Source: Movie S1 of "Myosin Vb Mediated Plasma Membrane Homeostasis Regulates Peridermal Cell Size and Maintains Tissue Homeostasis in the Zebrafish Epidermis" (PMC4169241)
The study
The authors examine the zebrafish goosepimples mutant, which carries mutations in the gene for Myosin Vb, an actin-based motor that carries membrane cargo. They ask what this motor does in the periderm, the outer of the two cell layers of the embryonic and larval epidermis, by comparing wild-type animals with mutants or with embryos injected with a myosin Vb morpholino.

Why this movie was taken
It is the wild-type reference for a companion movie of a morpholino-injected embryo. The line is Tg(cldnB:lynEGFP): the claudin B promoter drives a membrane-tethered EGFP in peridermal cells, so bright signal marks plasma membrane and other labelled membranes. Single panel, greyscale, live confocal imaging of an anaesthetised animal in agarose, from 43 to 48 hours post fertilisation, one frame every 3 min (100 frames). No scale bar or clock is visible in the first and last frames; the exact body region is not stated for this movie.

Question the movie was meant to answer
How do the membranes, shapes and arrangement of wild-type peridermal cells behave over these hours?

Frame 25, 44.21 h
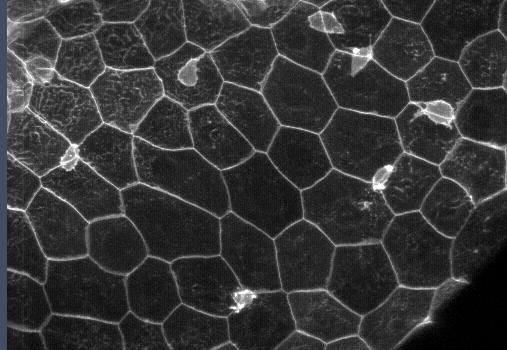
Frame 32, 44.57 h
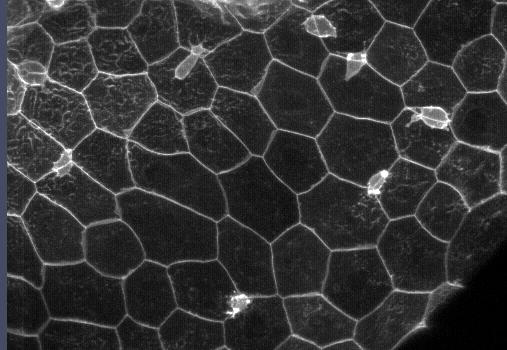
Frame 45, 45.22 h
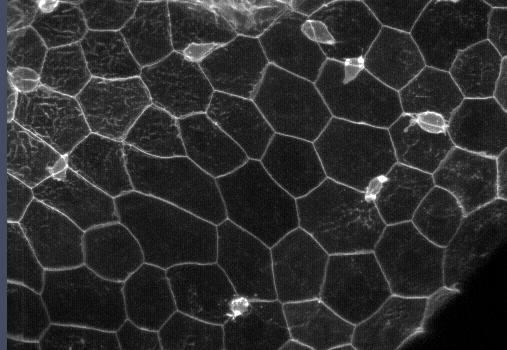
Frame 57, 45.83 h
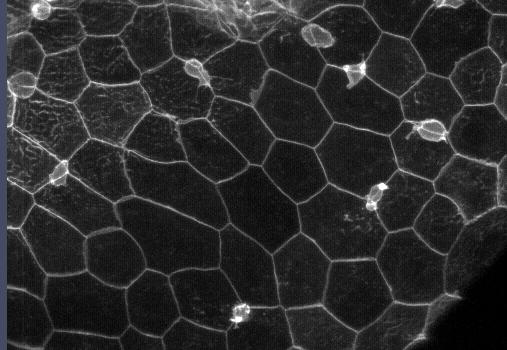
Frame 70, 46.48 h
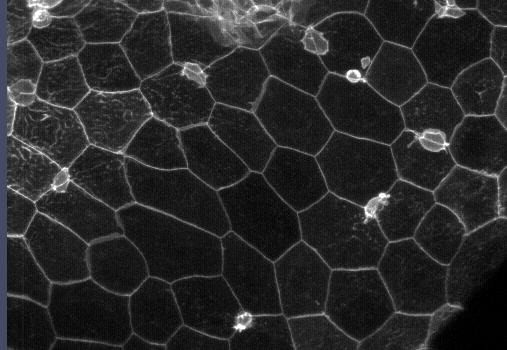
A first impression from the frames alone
Lens-shaped pair of membrane lines forms across the oval cell: possible opening between peridermal cells. Frames: at 43.0-43.9 h the cell is ragged and a border crosses it. It rounds up by about 45 h. A bright upper contour and a middle line then meet at both ends, where the peridermal border enters. From about 46.3 h a paler rim extends beyond the upper contour, so that contour no longer looks like the cell's edge. By 47-48 h two nearly parallel lines span the cell. Inference: the border may have split around a narrow exposed apical surface, as when an ionocyte or secretory cell emerges from below. The notes record only smoothing. A fold, or the projection of a rounded body under an intact border, could look the same.

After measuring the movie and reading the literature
Skin cell's bright edge pulls inward
In one cell of a live zebrafish embryo, lying across the border between two outer skin cells, the bright upper outline moves inward towards the border line crossing it, so the gap between the two lines shrinks rather than opening.

This report concerns one cell in one embryo, and the decisive test, a z-stack or tight-junction marker, cannot be run on this movie. Which layer each line belongs to is therefore inferred.

The cell is a small lynEGFP-bright cell lying across the border between two wild-type peridermal cells. The first reader saw a lens-shaped pair of lines form over it and suggested the border was splitting to expose a cell from below. The late picture is real: two lines span the cell, meet at or near its ends, and a pale rim lies beyond the upper one.

The history is different. Both lines are there at the start. The middle one is the border already crossing the cell at 43 h. It is a single peak in 688 of 693 profiles; the five exceptions are brief and off centre, and splits below 3 px would be missed. It does not fade relative to free borders, although it is narrower than they are. The upper line is the cell's edge until about 45.8 h, then moves inward and leaves a pale rim. The gap falls from 15.6 to 6.2 px, with two small reversals. A newly splitting border should start at zero and widen.

The simplest account is a cell mostly beneath an intact border, rounding up while its bright contour pulls in from a flatter margin. Movie S3 shows one pale cell under a single unsplit border, without the second line.

A serious rival remains: a surface exposed from the outset that narrows. The upper line joins the border's entry points and for two hours reaches a vertex, and the rim is brighter than the lens interior. The paper's wild-type stills show small ovals set into borders, in ZO-1 (Fig. 1E) and lynEGFP (Fig. S5C), without describing them. Against it, the middle line is nearly straight while the upper bows.

None of three other movies repeats the event in sampled frames, but none matches stage and genotype. None of three other bright cells in this movie clearly does.

The source passages use Movie S1 for membrane endocytosis and neighbour change, not this cell. The nearest opened paper describes zebrafish ionocytes maturing from 36 hpf with apical openings in fixed larvae; what is left here is a live record of one unidentified cell. Xenopus emergence ends in surface expansion, unlike this inward movement. Formation of an opening is not supported, and interest is low.

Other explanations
(1) Exposed surface already present at frame 1, bounded by the middle and upper lines, that narrows (about 35%). FOR: near-closed bright contour with a pale ragged lamella outside it from the start; a similar ring in the left-vertex cell; small oval ZO-1 rings on or beside wild-type borders in Fig. 1E; an oval lynEGFP cell at a vertex, flanked by two lines continuous with borders, in wild-type Fig. S5C at 40 hpf; rim brighter than lens. AGAINST: one side is straight and in line with the border, the other bowed; early the lens is dimmer than the lower half (113 vs 146) and late slightly brighter (95 vs 88), which is ambiguous.

(2) The first reader's reading, a border splitting into a new opening during frames 25-100 (about 6%). AGAINST: both lines predate it, the gap narrows from 15.6 to 6.2 px, no lasting split. FOR: the final lens shape; five brief doubled profiles at 44.2-44.7 h. A split under 3 px would be missed.

(3) Projection, focus or tilt change making the rim appear (about 9%). AGAINST: smooth movement over 40 frames while the outer margin moves separately. Not excludable without z.

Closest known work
Nearest opened: PMC1810426. Zebrafish epidermal ionocytes mature from 36 hpf and have apical openings by SEM at 72 hpf (deep holes about 2 um, or mesh). Same: tissue and a plausible cell class. Differs: fixed endpoints with cell-type markers. Left as new: a 5 h live record of one unidentified cell whose contour moves in beside a border.

PMC9616887 (opened): Xenopus multiciliated cells pull on vertices and insert mostly at fourfold or higher vertices (threefold 6.6%). Differs: no vertex is seen to open here.

PMC12274442 (opened): Xenopus apical emergence is anchoring, insertion, then surface expansion. Differs: this contour moves inward.

PMC11528218 (opened): cldnb:lynEGFP time-lapse of ionocyte progenitors invading neuromasts at 3 dpf. Same line, different site and process.

PMC8746730 (opened): zebrafish epidermal mucous cells; no opening dynamics in the passages returned.

PMC6459544: search result only, not opened.

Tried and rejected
Border splitting: tested by peak counts in 693 profiles with a synthetic-split control (two peaks from 3 px, blind at 2.5 px or less), by width and amplitude against free borders, and by line bow; none shows a lasting split. My earlier wording, single in every sampled profile and a strictly steady fall, was too strong: 5 profiles are doubled and 2 five-frame steps rise. Cover inferred from brightness: mixed and projection unknown, so not used to decide. Automatic tracking of the other bright cells failed for the left and top ovals, so fixed windows replaced it. Frame 1 of the profile series is unreliable and was left out of a check.

